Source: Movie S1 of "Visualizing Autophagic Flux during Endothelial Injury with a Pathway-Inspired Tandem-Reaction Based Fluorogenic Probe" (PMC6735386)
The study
The authors design AFG-1, a BODIPY-based probe intended to brighten with peroxynitrite and, once converted, further with acid, and test it in solution, cultured endothelial cells and live mice.

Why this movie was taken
It is the in vivo test. Adult male C57BL/6 mice received adenovirus-mRFP-LC3 in the cortex, then photothrombosis (light plus rose bengal) to block cortical vessels. About 24 h later AFG-1 was injected into the cortex and the penumbra was imaged by two-photon microscopy, about 200 µm below the surface. Green: AFG-1. Red: mRFP-LC3, a marker of autophagic vacuoles; yellow is overlap. Texas Red dextran was also given intravenously in the methods. Single panel with a grid; scale bar 20 µm. The printed clock runs from 0 to roughly 72-74 s (last digits overlap), about 2.5 s per frame; the text states 30 s.

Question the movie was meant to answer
What do the AFG-1 and mRFP-LC3 signals look like in injured cortex, how do they relate in space, and do they change over the recording?

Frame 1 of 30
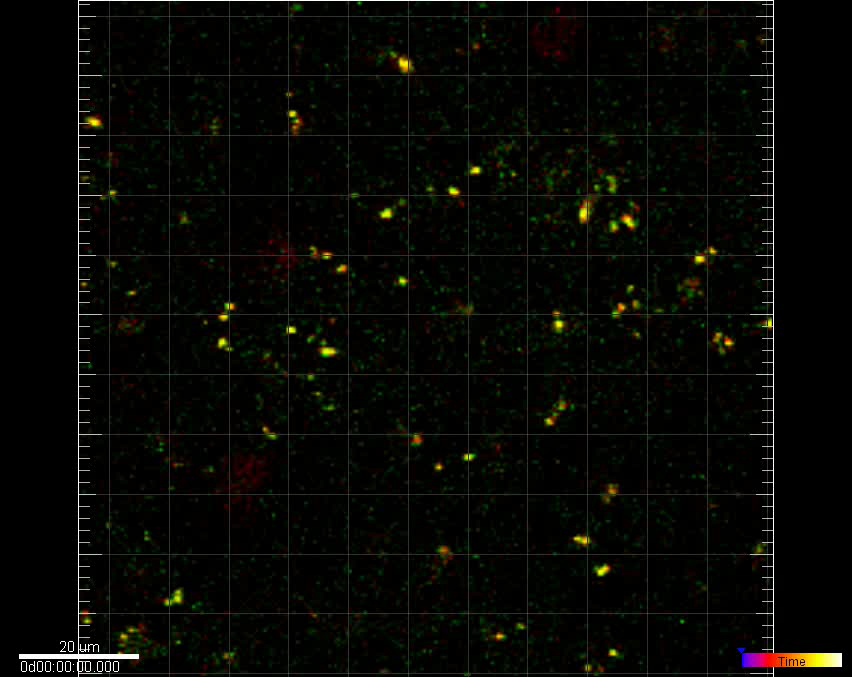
The tissue is penumbra, the stressed but potentially salvageable cortex bordering a photothrombotic infarct, about a day after its vessels were blocked. Endothelium, neurons and glia here share a failing blood supply. Cells normally enclose damaged organelles and proteins in LC3-coated autophagosomes, which fuse with lysosomes, acidify and digest their cargo. In ischemic tissue, superoxide and nitric oxide combine into peroxynitrite, which can damage cells and help trigger autophagy. AFG-1 is designed to report both steps, converting with peroxynitrite and then brightening in acid. mRFP tolerates acid, so mRFP-LC3 can mark autophagosomes and autolysosomes alike.

The cells already contain dozens of discrete puncta, roughly 1–3 µm across, and most of the bright ones carry both signals. Converted probe therefore appears to sit in or beside LC3-positive vacuoles, probably acidic ones. Some puncta cluster within several micrometres, perhaps around single cell bodies, and some clusters hold neighbouring spots richer in one signal, which could reflect different maturation stages. Three faint, diffuse patches about 7–9 µm wide in the mRFP channel may be cell bodies with cytosolic LC3, or dextran in capillaries.

No vessel outline identifies the cells as endothelial. Lipofuscin, which glows in both channels, or spectral bleed-through could also produce overlap, and one frame cannot show autophagic flux.

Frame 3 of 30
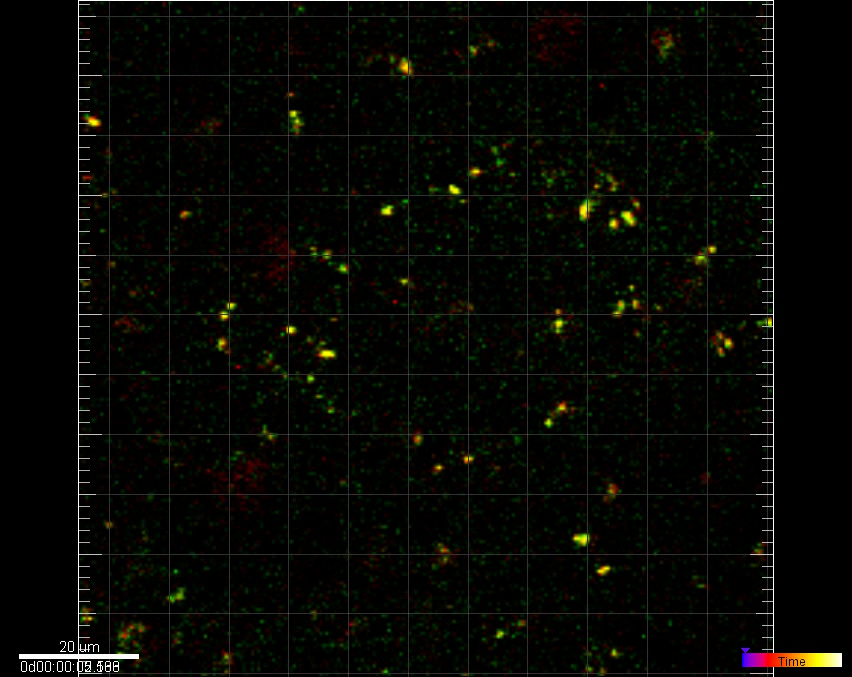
The autophagic vacuoles are mostly holding still: nearly every bright double-labelled punctum keeps its place and its neighbours over these few seconds. In other work, axonal autophagosomes carried by dynein cover about half a micrometre per second, so sustained runs at that speed should be noticeable here. The lack of any clear run fits vacuoles parked in cell bodies, or residual bodies such as lipofuscin, which would also stay put.

What does change is the balance of the two signals. Some puncta shift from mRFP-LC3-rich toward AFG-1, others shift the opposite way, and one faint cluster brightens in both. Autophagosome maturation usually takes minutes, and a wave of peroxynitrite or acidification should push AFG-1 one way, so detection noise or slight tissue movement through focus is the likelier cause. The diffuse mRFP-channel patches persist, which does not settle whether they are cell bodies or dextran-filled capillaries.

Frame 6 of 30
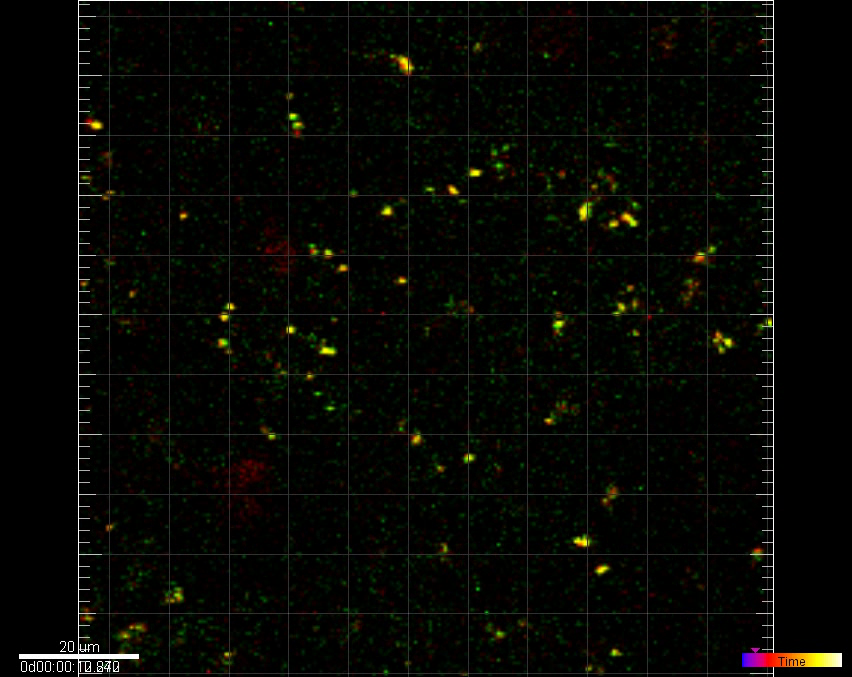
The vacuoles show no net change over these roughly 7 seconds. Bright double-labelled puncta hold their positions, so neither signal reports a new burst of autophagosome formation, fusion or clearance.

Several weaker clusters dim and recover in place within one or two frames, and different clusters do so at different moments. Peroxynitrite conversion of the probe is presumably irreversible, so it should not undo itself in seconds. Acid brightening could reverse, but synchronized leak and re-acidification of neighbouring vacuoles is unlikely, and mRFP, which tolerates acid, often fades along with AFG-1. Heartbeat or breathing shifting tissue during the scan, together with few photons, explains this more easily.

The diffuse mRFP-channel patches also stay put. One has several puncta just beside it, as a cell body with perinuclear vacuoles might, but the other two lack such obvious company, so their identity remains open.

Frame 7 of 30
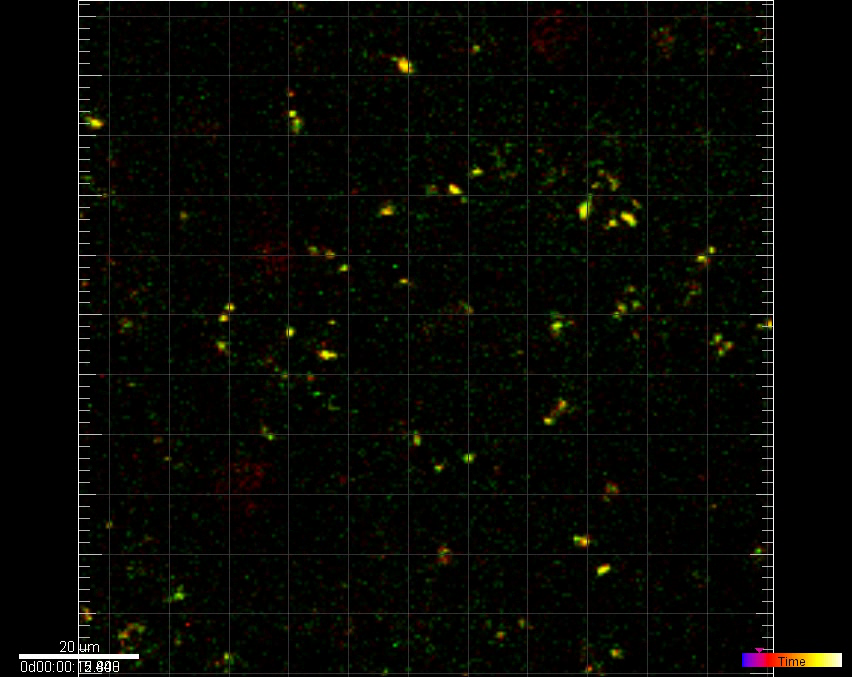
The autophagic vacuoles remain at a standing balance over this 2.5-second step. The bright double-labelled puncta keep their places, and none clearly travels, fuses or disappears.

A row of three puncta beside one diffuse mRFP-channel patch is informative. The middle one loses AFG-1 relative to mRFP-LC3 while its neighbour a few micrometres away shifts toward AFG-1. Peroxynitrite can diffuse several micrometres or more before it reacts, so a burst of it should push such close neighbours the same way. Independent pH swings in single vacuoles could produce opposite shifts, but changes this small are within the frame-to-frame flicker, so they are not evidence of maturation. A paired cluster elsewhere brightens in both channels at once, which fits vacuoles moving into focus better than new probe conversion or LC3 recruitment.

The diffuse patches persist with a changing grain, as expected from a dim signal, and remain unidentified.

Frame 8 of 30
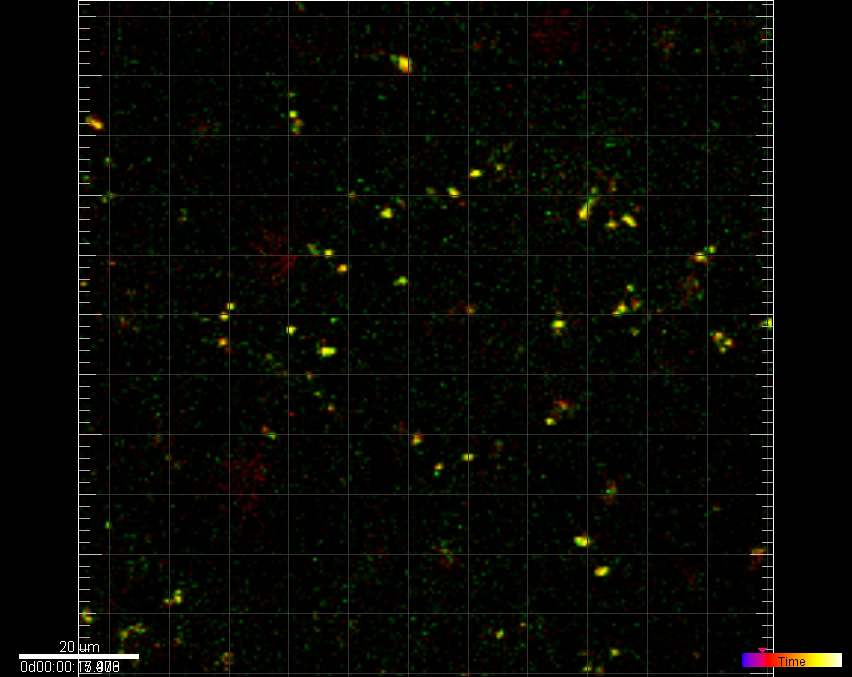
The autophagic vacuoles stay in the same steady state over this 2.5-second step, and the main news is a reversal. In the row of three puncta beside one diffuse mRFP-channel patch, the middle vacuole regains AFG-1 signal while its outer neighbour swings back toward mRFP-LC3, undoing the previous frame's opposite shifts. Probe conversion by peroxynitrite should not undo itself, and two vacuoles trading pH in step is improbable, so this further supports detection noise or focus changes over maturation.

Bright double-labelled puncta move by only about half a micrometre or less. Some neighbours at a similar scan level shift together while others shift the opposite way, more like tissue pulsing with heartbeat or breathing during the scan than motor-driven transport.

One of the largest vacuoles shows a clearer AFG-1-rich extension. It could be a lysosomal tubule or a vacuole docked alongside, but a fainter version was already there, so fusion cannot be claimed.

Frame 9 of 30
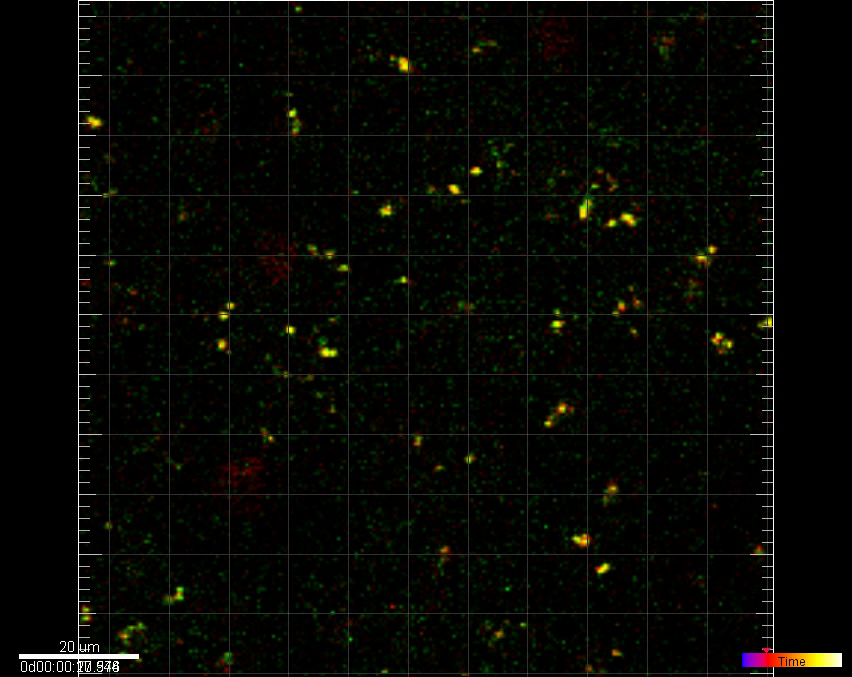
The autophagic vacuoles remain at their standing balance, and in the row of three beside a diffuse mRFP-channel patch the outer vacuole swings back once more. It tilts toward AFG-1 because its mRFP-LC3 signal falls by almost half while its AFG-1 barely changes. Maturation by acidification should raise AFG-1 and spare mRFP, so this is the wrong way to get there. The middle vacuole dims in both channels with its balance unchanged, as slight movement or noise would produce.

Elsewhere, three vacuoles within about 10 µm of each other dim together in both channels, while a pair higher up gains signal in its mRFP-LC3-rich member and looks almost bridged. Because acid-tolerant mRFP changes along with AFG-1, slight tissue movement through focus explains this better than a pH change, and the apparent bridge is not evidence of fusion.

The AFG-1-rich extension on the large vacuole is now shorter and more compact. A lysosomal tubule could retract this quickly, but a small tilt or focus shift would look the same, so the earlier tubule or docking reading gains no support.

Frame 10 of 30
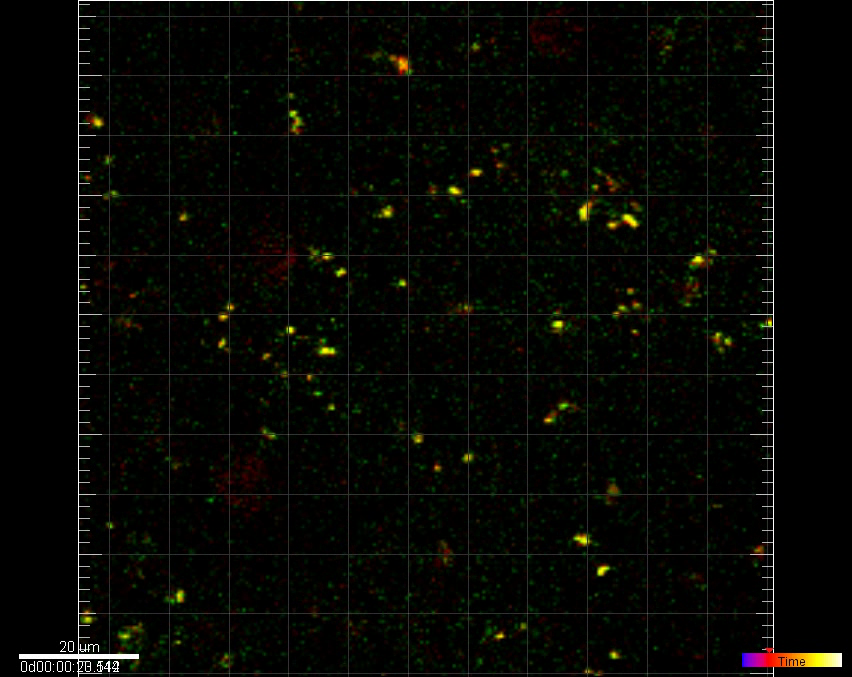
The autophagic vacuoles still hold their standing balance, with no clear run, fusion or loss over this 2.5-second step. One bright vacuole near the cortical field's upper edge does lose AFG-1 while keeping its mRFP-LC3. That is the pattern expected if a lysosome leaked protons, because converted AFG-1 needs acid for its full brightness and mRFP does not. Elsewhere, however, one member of a close pair swings the opposite way, from mRFP-LC3-rich to AFG-1-rich, so the tissue shows no common pH or peroxynitrite change. Unless the AFG-1 loss persists, flicker remains likelier.

A bright double-labelled vacuole at the field edge opposite the trio shifts inward by about 0.4–0.5 µm, more than its usual sideways jitter. This could be a short motor-driven step or local tissue slip.

The extension on the large vacuole now looks mRFP-LC3-rich instead of AFG-1-rich. A stable lysosomal tubule should not exchange its label this fast; slight movement bringing a neighbouring LC3-positive structure into focus, or noise, fits better and further weakens the tubule idea.

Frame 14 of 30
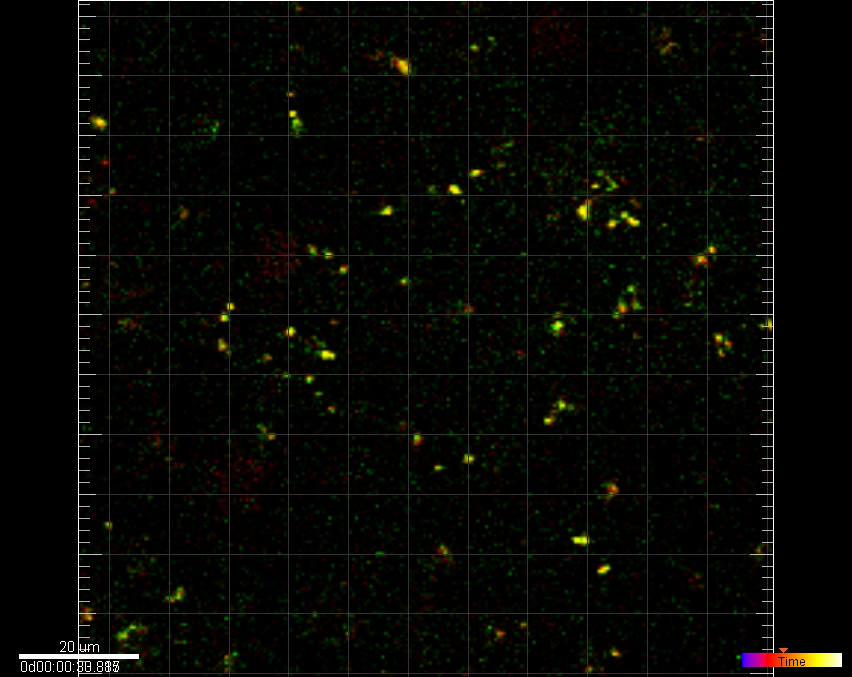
Most autophagic vacuoles keep their standing balance over these 10 seconds, but one field edge, opposite the trio, shows change that builds. The bright vacuole there creeps a further 0.4 µm inward, about 0.04 µm per second, far slower than dynein-driven axonal runs. About 6–7 µm away, a faint blurred spot sharpens into a punctum whose mRFP-LC3 signal roughly doubles while its AFG-1 stays weak and erratic. An autophagosome gathering LC3 before it acidifies would look like this, but so would a vacuole drifting into focus, and one dim punctum cannot separate them.

The possible proton leak near the upper edge fails its test: that vacuole regains AFG-1 beside its mRFP-LC3 within one frame and keeps much of it. The trio dims sharply in both channels, then recovers 2.5 seconds later in the same arrangement. LC3 membranes cannot plausibly be lost and rebuilt that fast, so brief movement out of focus fits best.

One elongated double-labelled vacuole in the brightest group now shows two lobes that last several frames. Lysosomes can divide this way, but the overall length barely changes, so two touching vacuoles coming into better view is likelier.

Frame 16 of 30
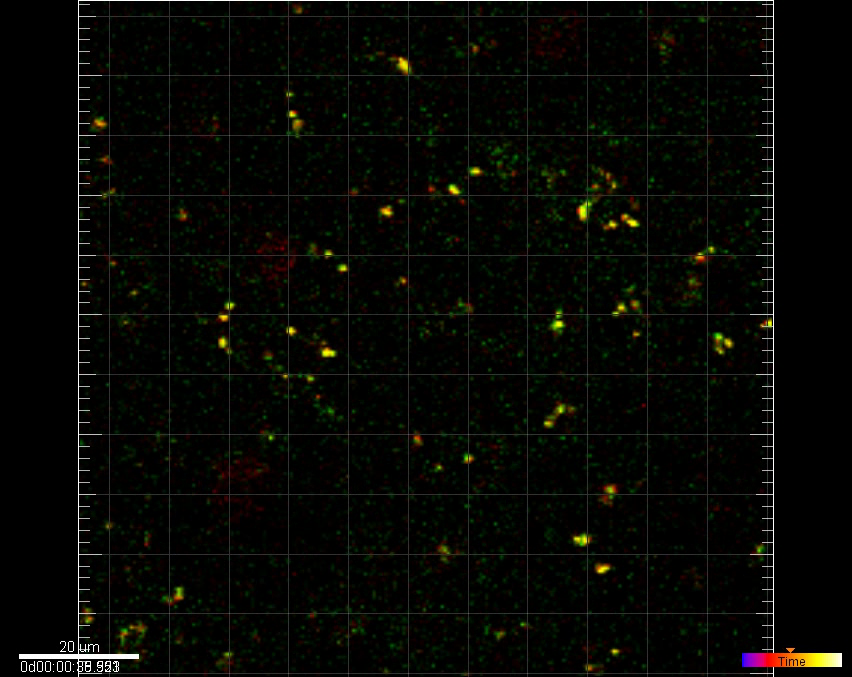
Most autophagic vacuoles keep their standing balance over these 5 seconds: the bright double-labelled puncta hold their places, and none makes a sustained run or is clearly lost. The punctum that sharpened near one field edge stays, still richer in mRFP-LC3 than in AFG-1, while the vacuole above it pauses after its inward creep. Persistence over several frames sets this punctum apart from flicker, although a slow focus change would persist too.

One isolated vacuole shifts stepwise from AFG-1-rich to mRFP-LC3-rich, as proton leak would predict. Another about 10 µm away shifts the other way, as acidification would. With only two steps each, and similar swings having reversed before, these remain flicker and not opposite maturation events.

In one close pair, the gap fills with weak signal in both channels. Both ends stay distinct and an earlier apparent bridge elsewhere was not evidence of fusion, so contact or blur is likelier.

The faint AFG-1-leaning haze near the brightest group, present since the start, is a little stronger but within its earlier range. It includes dim puncta poor in mRFP-LC3, which could be acidic compartments without LC3. The diffuse mRFP-channel patches persist, still unidentified.

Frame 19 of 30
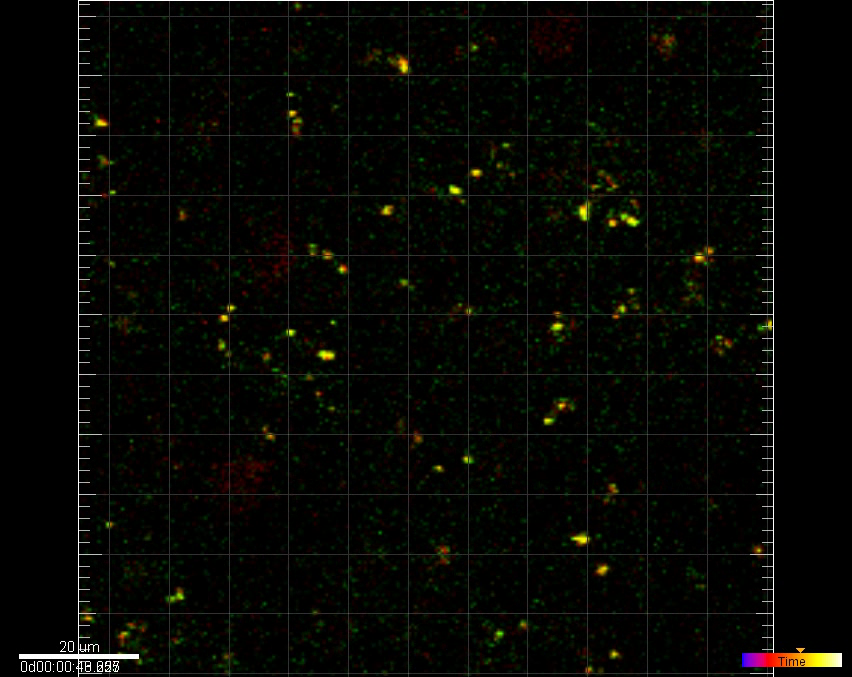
Most autophagic vacuoles keep their standing balance for another 7 seconds or so. The exception is the punctum that sharpened near one field edge: its AFG-1 signal now climbs to about twice its level a few frames ago, bringing it close to its mRFP-LC3. LC3 first and acid-enhanced probe later is the order expected of a maturing autophagosome. Autophagosome maturation usually takes minutes, though, and mRFP-LC3 also strengthens over these frames, so a vacuole settling into focus remains at least as likely.

The AFG-1-leaning haze near the brightest group falls back to its earlier level without disappearing. The bridged pair separates again into two distinct ends, which argues against fusion.

One isolated vacuole turns from mRFP-LC3-rich to AFG-1-rich and stays that way for three frames, as acidification might predict. Its AFG-1 signal does not keep rising, however, and the vacuole is dimmer by the end. Acid should not quench mRFP, so a focus shift or noise is likelier.

The cluster near the far edge dims, returns as a small ring, then dims again, in both channels. Pulsing tissue, sampled every 2.5 seconds, could produce this without any vacuole being lost.

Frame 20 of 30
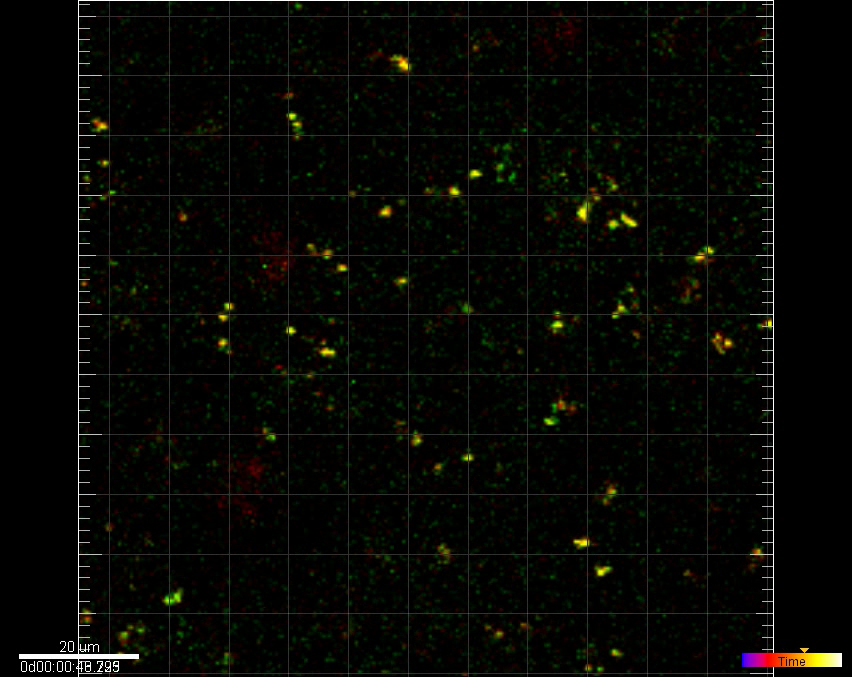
The autophagic vacuoles keep their standing balance over this 2.5-second step, with no clear run, division or loss. In the brightest group, a vacuole that showed two touching lobes now looks like one continuous rod about 3 µm long. Lobes could merge through fusion, but the overall length hardly changes and the rod has not rounded up, so two touching vacuoles blurred together by slight movement remains likelier.

The weak AFG-1-leaning cluster nearby becomes still more dominated by AFG-1, with little mRFP-LC3. Acidic lysosomes lacking LC3 could look like this if they held converted probe, although the same spot showed somewhat more mRFP-LC3 one frame earlier. The nearest bright vacuoles change no more than their usual flicker, so no common peroxynitrite or pH change is evident. The punctum that sharpened near one field edge now carries both signals about equally.

The ring-like cluster near the far edge brightens again in both channels. Its repeated return supports vacuoles moving through focus, not LC3 membranes being lost and rebuilt.

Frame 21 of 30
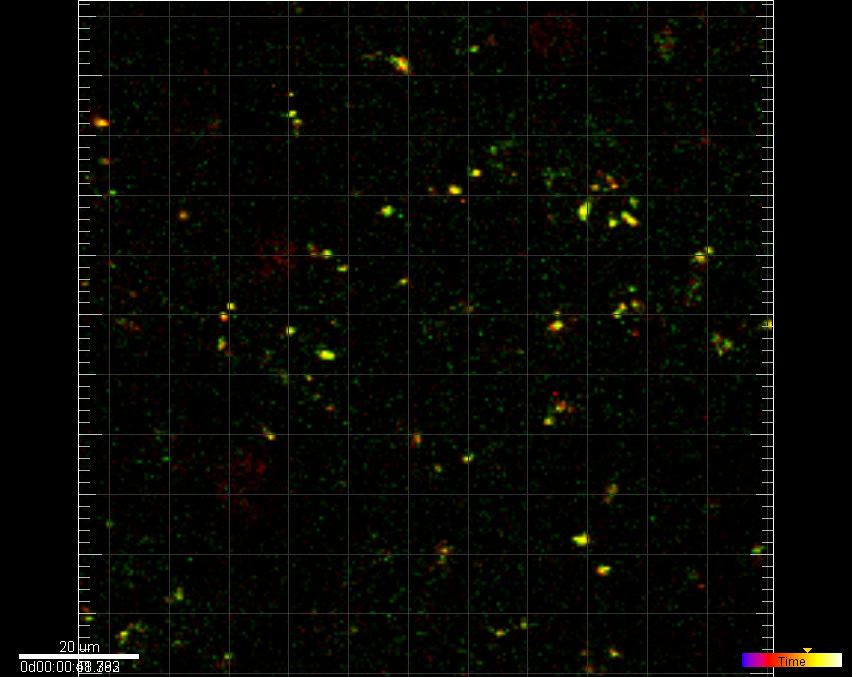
The autophagic vacuoles keep their standing balance over this 2.5-second step, with one sharp local dimming. A bright, AFG-1-rich vacuole near the field's lower edge loses about half of its signal and leaves a fainter double-labelled body in place. Lysosomal rupture or proton leak could cut AFG-1 this fast, but mRFP-LC3 falls in nearly the same proportion, and acid loss should not dim mRFP. Movement out of focus is therefore likelier unless the loss persists.

The rod in the brightest group stays about 3 µm long, with a slightly more mRFP-LC3-rich end, so it still shows no rounding that would support fusion. The weak AFG-1-dominated cluster nearby thins to a few spots without gaining clear mRFP-LC3. LC3-poor lysosomes remain possible, but the signal is close to background.

Elsewhere, one isolated vacuole turns AFG-1-rich while another, over 30 µm away, turns toward mRFP-LC3, again arguing against a tissue-wide peroxynitrite or pH change.

